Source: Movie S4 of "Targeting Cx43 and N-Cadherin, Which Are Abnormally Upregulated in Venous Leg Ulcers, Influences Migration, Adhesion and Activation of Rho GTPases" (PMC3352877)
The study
The authors examine skin biopsies from human wounds and use mouse wounds and cultured 3T3 mouse fibroblasts to test what the gap junction protein Cx43 and its partner proteins do in cell migration, adhesion and the cytoskeleton.

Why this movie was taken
To follow actin in living cells after a scratch wound. 3T3 fibroblasts stably carrying either a control vector (p.Sup, left panel) or a short-hairpin RNA against Cx43 (Cx43shRNA, right panel) were transfected with RFP-actin. Sixteen hours later the confluent layer was scratched and front-row cells were imaged by confocal microscopy. The signal is RFP-actin, although it is displayed in green; cells without visible signal may be present but unseen. The wound side is not labelled. Frames are 2 min apart; the printed clock runs from 0 to about 1 h 18 min. Scale bar 25 µm in each panel.

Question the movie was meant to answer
How do the actin structures and the cell edge behave over time after wounding in control and Cx43shRNA fibroblasts, and do the two differ?

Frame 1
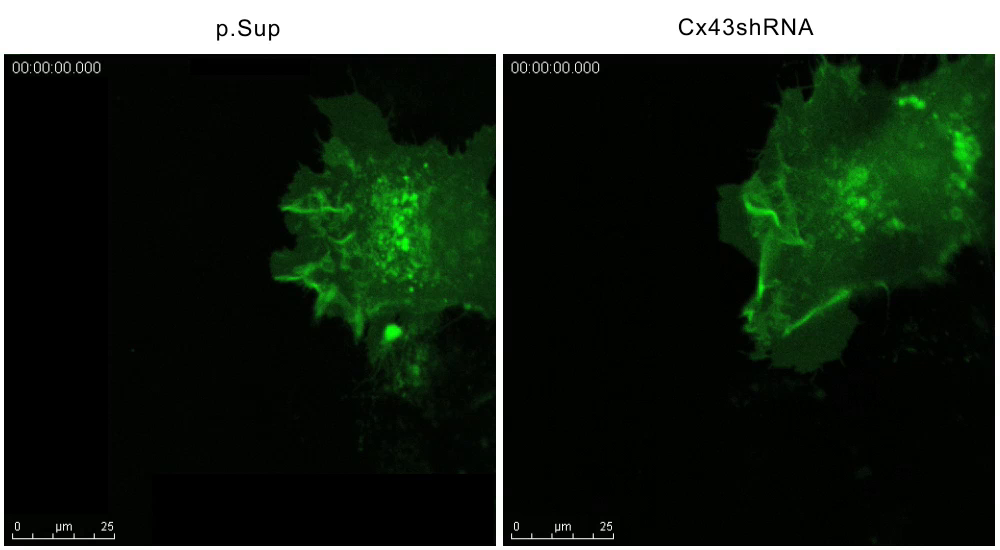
A fibroblast moves by polymerising actin against its front membrane, which pushes out a thin lamellipodium. New adhesions anchor that sheet, and myosin pulls on actin bundles behind it. Protrusion that fails to adhere typically lifts and folds back as a ruffle. In a confluent layer, N-cadherin junctions and Cx43 gap junctions link neighbours, and a scratch frees one side of the front-row cells. Cx43 can also influence the cytoskeleton through its binding partners, so the test is whether knocking it down changes how the edge extends, ruffles and retracts.

Both cells already look spread and active at the start. The control cell has a ragged, lobed margin with a broad, dim sheet on one flank, and short RFP-actin-rich ridges run inward from its front. The Cx43shRNA cell extends two smooth, thin sheets beyond long actin ridges, with fine spikes along another flank that could be filopodia or retraction fibres. The ridges are probably ruffles or folds, though contractile bundles could look similar in one frame. Puncta near each cell centre may be actin-associated vesicles or RFP-actin accumulations. Both cells probably face the wound on their signal-free side, but unlabelled neighbours could be there. One cell per condition, at one moment, cannot yet establish a difference.

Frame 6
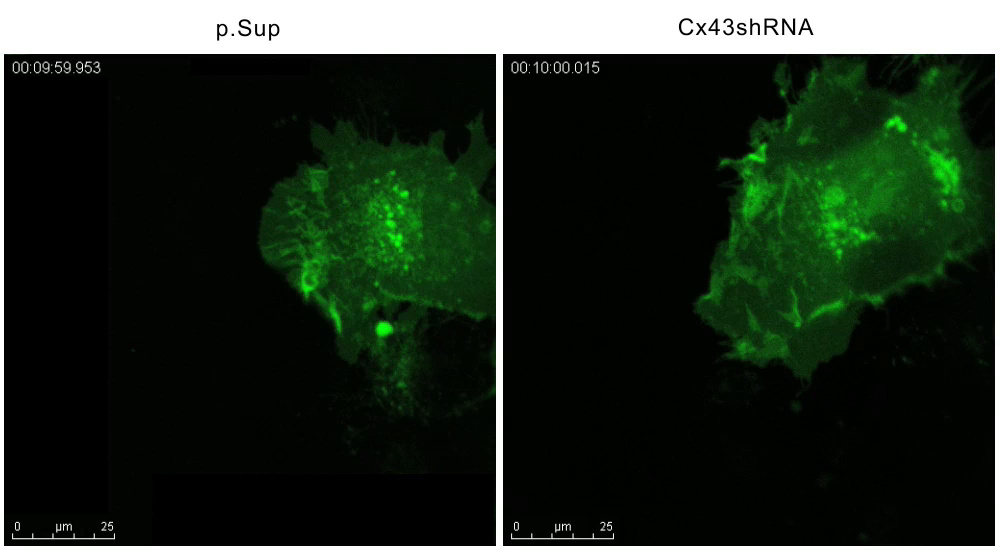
Both fibroblasts are cycling their front edge through protrusion, ruffling and renewed protrusion, probably as Arp2/3-driven actin growth outpaces stable adhesion. The front RFP-actin ridges rearrange between successive 2-min time points, which supports ruffles over stable bundles. The control cell withdraws its dim flank sheet within about 4 min, leaving fine spikes that are probably retraction fibres. Its ragged front opens into a rounded sheet at 2 min, crumples into curled ridges at 4–6 min and re-forms a smooth, rounded lamellipodium by 10 min, for a net advance of about 3 µm.

In the Cx43shRNA cell, the ridges join by 2 min, and a broad, actin-rimmed sheet spans the front at 4 min. That rim folds and breaks into ruffles by 8–10 min, while a lower corner pushes out roughly 10 µm. The puncta beside its centre already travel about 7 µm toward the front and lower corner, while a fine fibre left behind its trailing margin stays put, so the body is moving and not only the edge. The ridge bordering its lower sheet persists, so it is more likely a contractile bundle or arc. Knockdown therefore leaves protrusion and ruffling intact here; its larger sheets could reflect Cx43 loss or simply cell-to-cell variation.

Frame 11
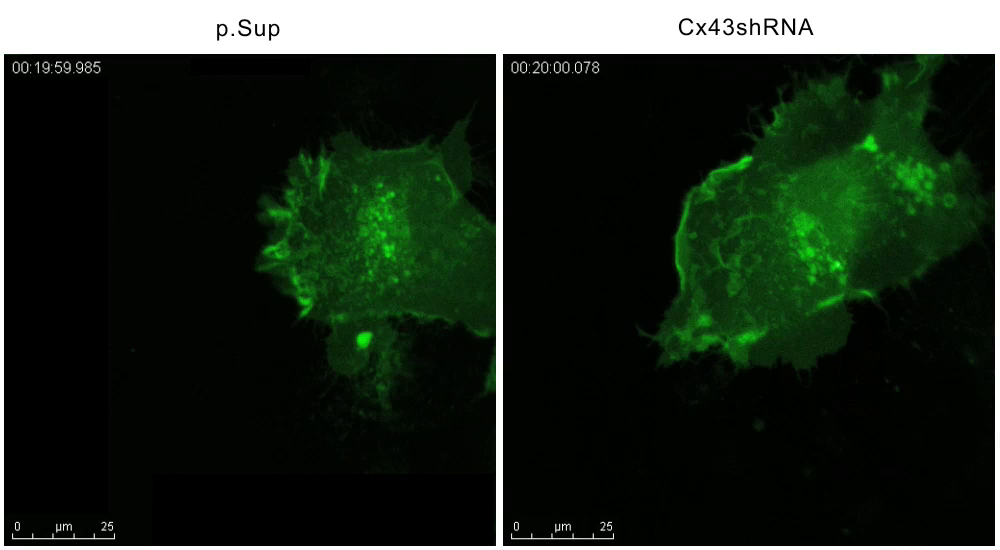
The two fibroblasts now differ in how much of their protrusion becomes advance. The control cell keeps making actin but gains almost no ground. By 12–14 min its smooth lamellipodium breaks into short, shifting RFP-actin ridges, and at 20 min its ragged margin lies about where it was at 10 min. Adhesions probably fail to hold each new sheet before it lifts and flows back.

The Cx43shRNA cell first pushes out its lower corner by roughly 10 µm, while its front folds into ruffles. By 16 min the front has reorganised into a nearly straight, actin-rich edge. That edge then bows outward at about 2 µm/min, leaving curled ruffle remnants behind it. Because the bright rim moves with the margin, it is probably a lamellipodium polymerising along its length, although an upward fold could contribute. The lower corner stalls and becomes spiky, so protrusion has shifted along the front. The body keeps pace: the puncta beside the cell centre move about 9 µm forward, against about 2 µm in the control cell.

This fits freer protrusion after Cx43 loss, but one cell per condition cannot establish the cause.

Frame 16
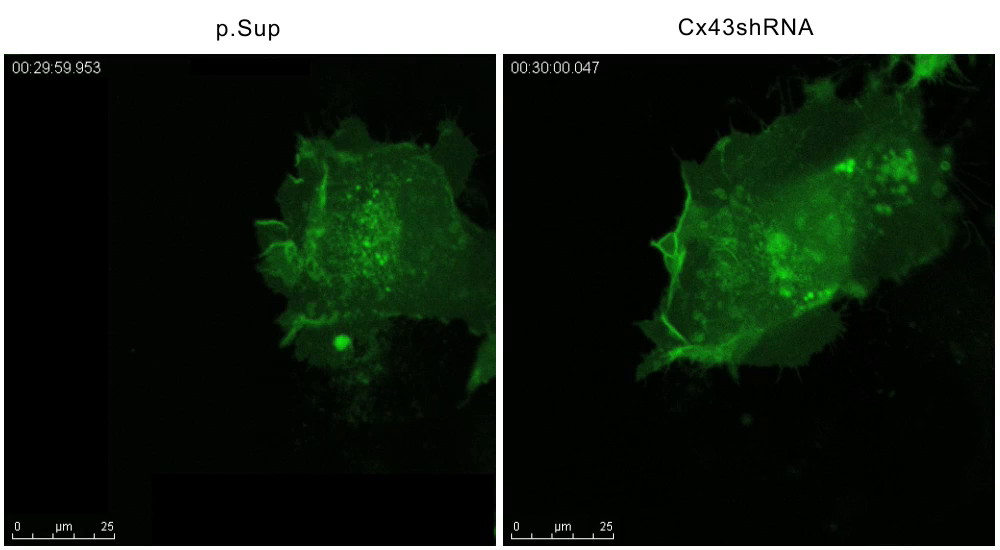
The Cx43shRNA fibroblast moves its body up into sheet it has already spread, while its front mostly breaks down and rebuilds. Its visible spread area hardly changes over these 10 min, yet the puncta beside the cell centre travel about 8 µm forward and the rear margin withdraws. At 22 min a thin, dim sheet extends about 5 µm beyond its bright RFP-actin band, which now lies inside the margin. The earlier moving rim therefore probably included, or became, an upward fold rather than purely a lamellipodial rim. Ruffles then crowd the front as parts of it withdraw at 24 min, probably where new sheet failed to adhere. Thin sheet spreads ahead of them again by 28 min. By 30 min a nearly straight, actin-rich edge with looped folds lies only about 1–3 µm beyond its 20-min position, although the upper shoulder has gained about 8 µm.

The control cell's front gathers into a spiky tip at 24 min, then re-forms lobes with curled rims, yet its foremost margin gains almost nothing. Its thin lower flank does spread, by about 10 µm, so control protrusion is not wholly unproductive. Its puncta shift about 3 µm forward.

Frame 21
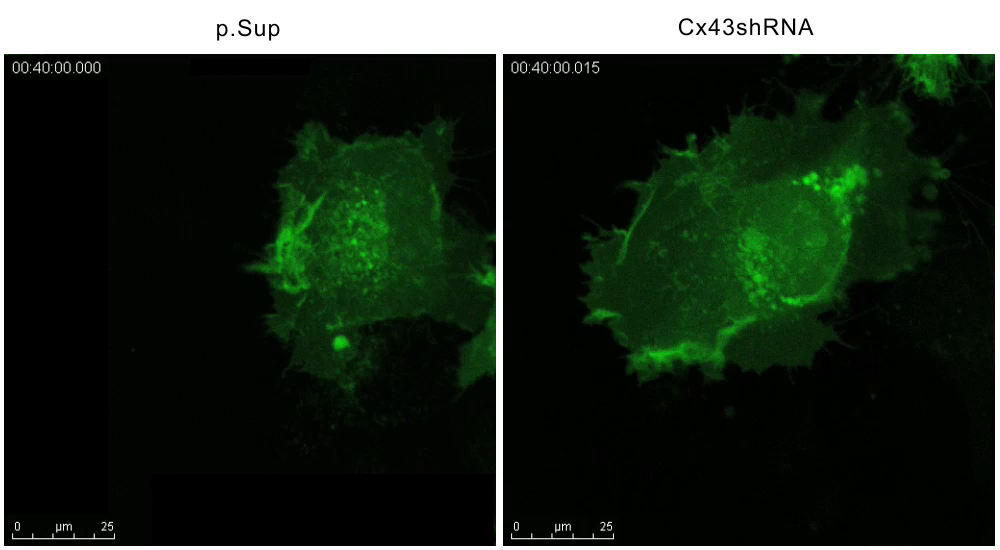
The Cx43shRNA fibroblast now makes its largest gain in spread area so far, while the control cell builds a rounded sheet and loses it. In the knockdown cell, lobes separated by a withdrawn notch at 32 min fill in by 34 min. The front then extends about 5–7 µm by 36 min, ending some 15–19 µm ahead at 40 min, and spread area grows by about 15%. The new sheet is dim and flat with short marginal spikes, so probably more of it is adhering; ridges at 38 min form well behind the edge without stopping it. The puncta at both ends of the central region continue forward by 6–8 µm, at about the pace they have held since the start, so here the front outruns a body that is already moving.

The control cell pushes out a smooth, rounded lamellipodium by 36 min, but within 2 min it crumples into an RFP-actin-rich tuft. By 40 min spikes, probably retraction fibres, project beyond a withdrawn margin. Its limitation therefore looks like holding protrusion rather than starting it. A second labelled cell has come up behind it and reaches its thinning rear with a spiky edge.

The knockdown cell's actin band curves around the rear of its rounded central region, continuous with the persistent lower ridge; it could be a contractile bundle or a fold.

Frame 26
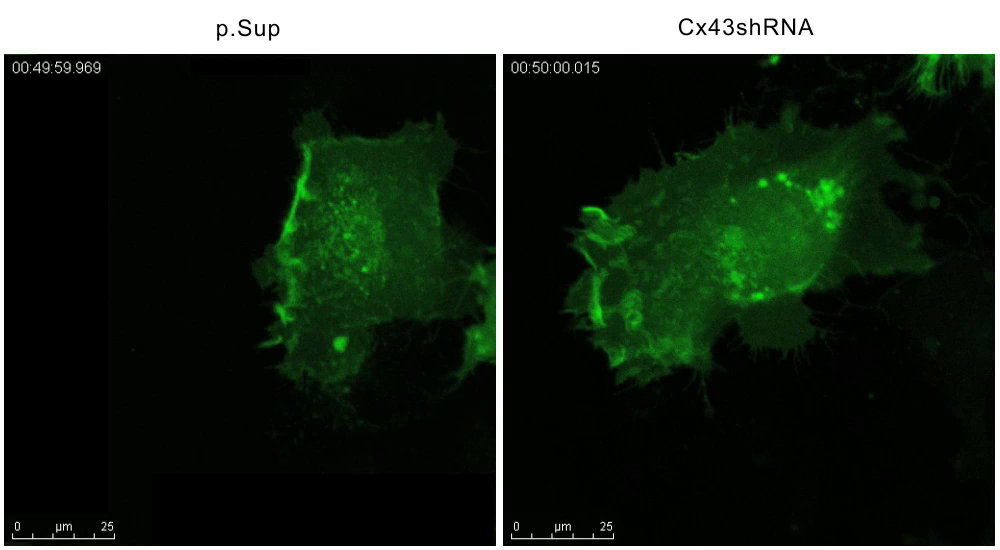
The Cx43shRNA fibroblast stops gaining spread area and carries its whole body forward, while the control cell still recycles its edge. The knockdown front stalls as folds break across it at 42–44 min. It then re-forms an actin-rich rim at 46 min and gains about 4 µm by 48 min, before curled and looped ruffles return. Behind it, both puncta clusters and the rounded central region, probably containing the nucleus, shift forward 5–6 µm, no faster than before. What has changed is the balance: the rear margin draws in and the lower sheet shrinks behind a fringe of probable retraction fibres, so withdrawal now offsets new protrusion and the area falls by about 5%. Myosin contraction and adhesion release probably drive this. The fine fibres left behind stay fixed in place, so the cell is moving across the substrate.

The bright front part of the lower ridge disperses by 42 min, so a fold is likelier than a bundle there.

The control cell's tuft unfolds into ruffles, then an almost straight actin line by 50 min, either an upright fold or a contracting edge. Its upper front has withdrawn a few micrometres; small thin lobes protrude below, without net advance.

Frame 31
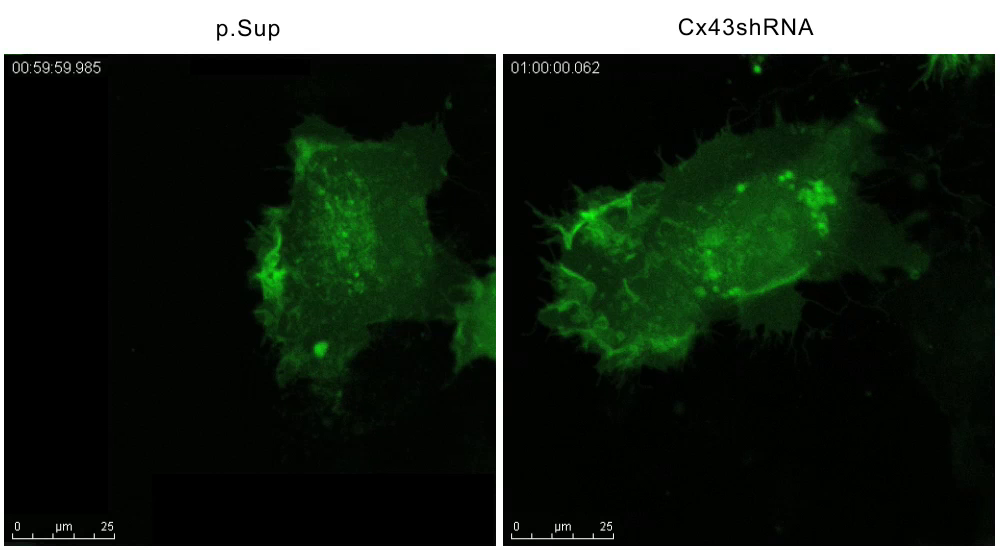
The control fibroblast again loses its foremost protrusion but keeps some ground along its middle front. By 52 min its straight RFP-actin line has parted into two roughly parallel ridges, favouring an upright fold over a contracting edge. A rounded lamellipodium then opens to about 4–5 µm beyond the old tip by 54 min. It crumples into spiky ruffles from 56 min, and by 60 min the tip lies only about 1 µm ahead of its 50-min position, although the margin beside it remains 4–6 µm farther out.

The Cx43shRNA cell gains about 3–4 µm by 52 min, largely holds that ground through 56 min, then adds a few more at its lower front. Its sheet is not immune to failure: the upper shoulder notches inward at 58 min, leaving an actin-rich arm whose spikes at 60 min are probably filopodia or retraction fibres. Front puncta move forward about 5 µm, the rear cluster only about 2 µm, so the body follows only partly.

The band along the lower side of its central region sharpens and straightens as the lower sheet shrinks, so a contractile bundle is plausible again for that segment.

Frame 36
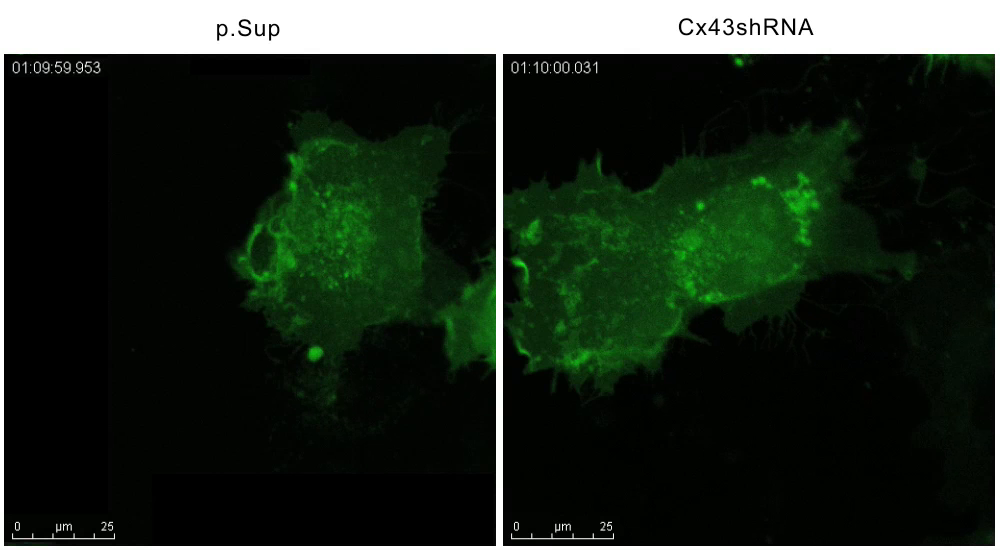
The Cx43shRNA fibroblast repairs its failed shoulder and turns a divided front back into one broad sheet. The actin-rich arm first thickens into spiky bars at 62 min and stays as a bright patch until about 66 min, while thin lobes spread around it. By 68 min dim, flat sheet is filling the shoulder and the patch is breaking up, probably because folds settle as new protrusion adheres; by 70 min the notch is much shallower. The front gains roughly 10 µm, first touching the field edge at about 64 min and meeting it along much of its width by 70 min, so its full advance is unknown. Puncta at both ends of the central region shift forward 4–6 µm and the rear margin withdraws by about 7 µm, so the body follows more evenly. The band along the central region persists throughout, as a stable contractile bundle would, though a lasting fold is not excluded.

The control cell's ruffles line up into a long actin ridge at 64 min, split, then curl into a ring, possibly a circular ruffle or macropinocytic cup. Its tip ends about 4 µm farther out, but its lower flank withdraws, so spreading is redistributed with little overall gain.

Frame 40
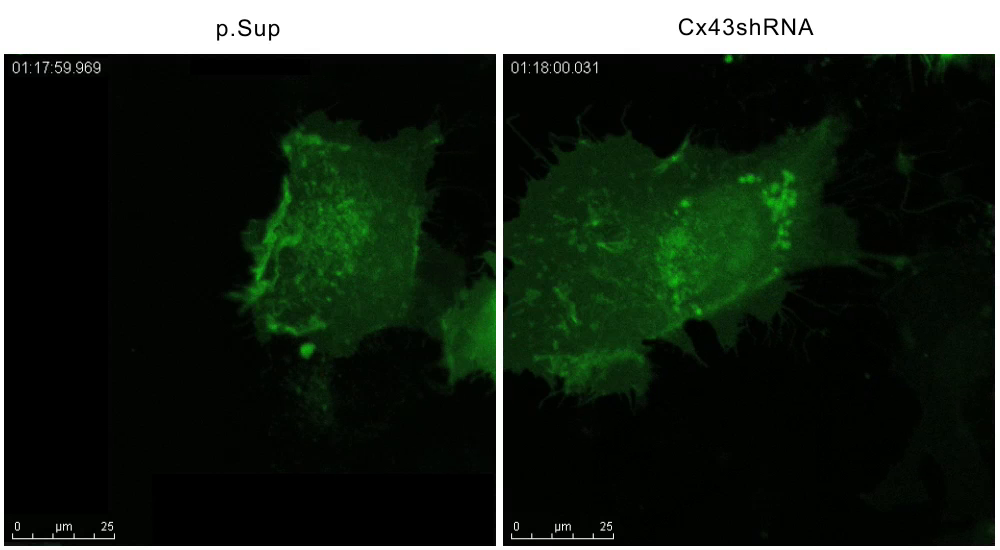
The Cx43shRNA fibroblast keeps most of its new spread area and pulls its body after it, while the control cell again rebuilds its edge almost in place. In the knockdown cell, the concave upper flank fills into a convex margin by 76 min, and ruffles at the front thin out over dim, flat sheet. Part of the upper front then withdraws by 78 min, leaving long, fine processes that are probably retraction fibres. Puncta at both ends of the central region shift forward about 3–5 µm and the rear margin withdraws by about 6 µm. The lower sheet breaks into tapering lobes tethered by fine fibres, consistent with release of its adhesions, and the band beside the central region persists.

The control cell's actin ring breaks into spiky ruffles by 72 min, curls again over a small lamellipodium, and ends as a long ridge with little net advance.

Over the whole recording both cell bodies move forward, but the knockdown body goes about three times as far and its front keeps ahead of it, so these cells differ mainly in retaining protrusion and in translocation. Because the knockdown front lies outside the field and each condition has one cell, this supports but cannot prove a Cx43 effect.

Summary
Fibroblasts advance by polymerising actin in a lamellipodium, anchoring it with adhesions and pulling the body forward. Both cells protrude, ruffle and withdraw throughout, in cycles lasting minutes.

The control cell opens rounded lamellipodia at about 2, 10, 36 and 54 min, but each crumples into RFP-actin-rich folds. Its foremost margin ends roughly 9–11 µm ahead. The Cx43shRNA cell forms a straight actin-rich front by 20 min, spreads a broad, dim sheet by 40 min, repairs a notched shoulder between 58 and 76 min, and leaves the field from about 64 min after advancing at least 50 µm.

Both bodies translocate: the puncta travel about 15 µm forward in the control and about 45 µm in the knockdown cell, the latter at a fairly steady pace of about 0.6 µm/min from the start. Field drift does not explain this. Fine fibres left behind the knockdown cell stay in place, as do fibres behind the control cell from about 32 min, though I have less certain markers there earlier. Faint debris beside the knockdown cell moves up to about 44 µm the same way, so it is probably carried by migrating, unlabelled neighbours. The sheet ahead of the puncta shortens by several micrometres in the control and lengthens by at least 7 µm in the knockdown.

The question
The movie answers partly. Both cells build similar actin structures: thin lamellipodia, shifting ruffles, spikes and occasional longer ridges. They differ in what follows. The control edge mostly folds back, leaving dense actin ridges close to the margin (40, 60 and 78 min). The Cx43shRNA edge also folds and retracts, clearly at 24 and 58–60 min, but recovers, retains more sheet (40 and 78 min) and is followed by the body.

This fits Cx43 loss favouring retained protrusion and faster movement. The authors' phase-contrast movie of the same two lines shows the same direction across several front cells, with the knockdown front going about twice as far in 3 h. Other work is mixed: Cx43 siRNA sped scrape closure in human skin fibroblasts (PMC5855826), whereas Cx43-knockout mouse embryonic fibroblasts protruded more but closed wounds more slowly and with poorer polarity (PMC3194834). Here there is one cell per condition, starting shapes differ and the knockdown front exits the field. Adhesion and Cx43 are not imaged, so cause and mechanism remain open.

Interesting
1. The control puncta advance further than the foremost margin while the cell's rear withdraws, so the region ahead of them shortens. The rear may be pulling forward against a poorly anchored edge. Moderately sure of the shortening, unsure of the cause. Track nuclei in many cells, with paxillin and myosin reporters, and inhibit ROCK.

2. The knockdown cell's puncta form clusters at opposite ends of the central region, some ring-like at 20 min, whereas the control's stay scattered in one field. They could be endosomes or macropinosomes made by ruffling, or overexpressed RFP-actin accumulations. Sure of the pattern in these cells, unsure of identity. Test with dextran uptake, Rab5 and LAMP1 markers, and LifeAct.

3. A band beside the knockdown cell's central region curves at 40 min, is straighter by 60 min and persists to 78 min. It could be a contractile bundle that helps move the nucleus, or a lasting fold. Low confidence. Test with myosin-light-chain imaging, z-stacks and laser cutting, looking for recoil.

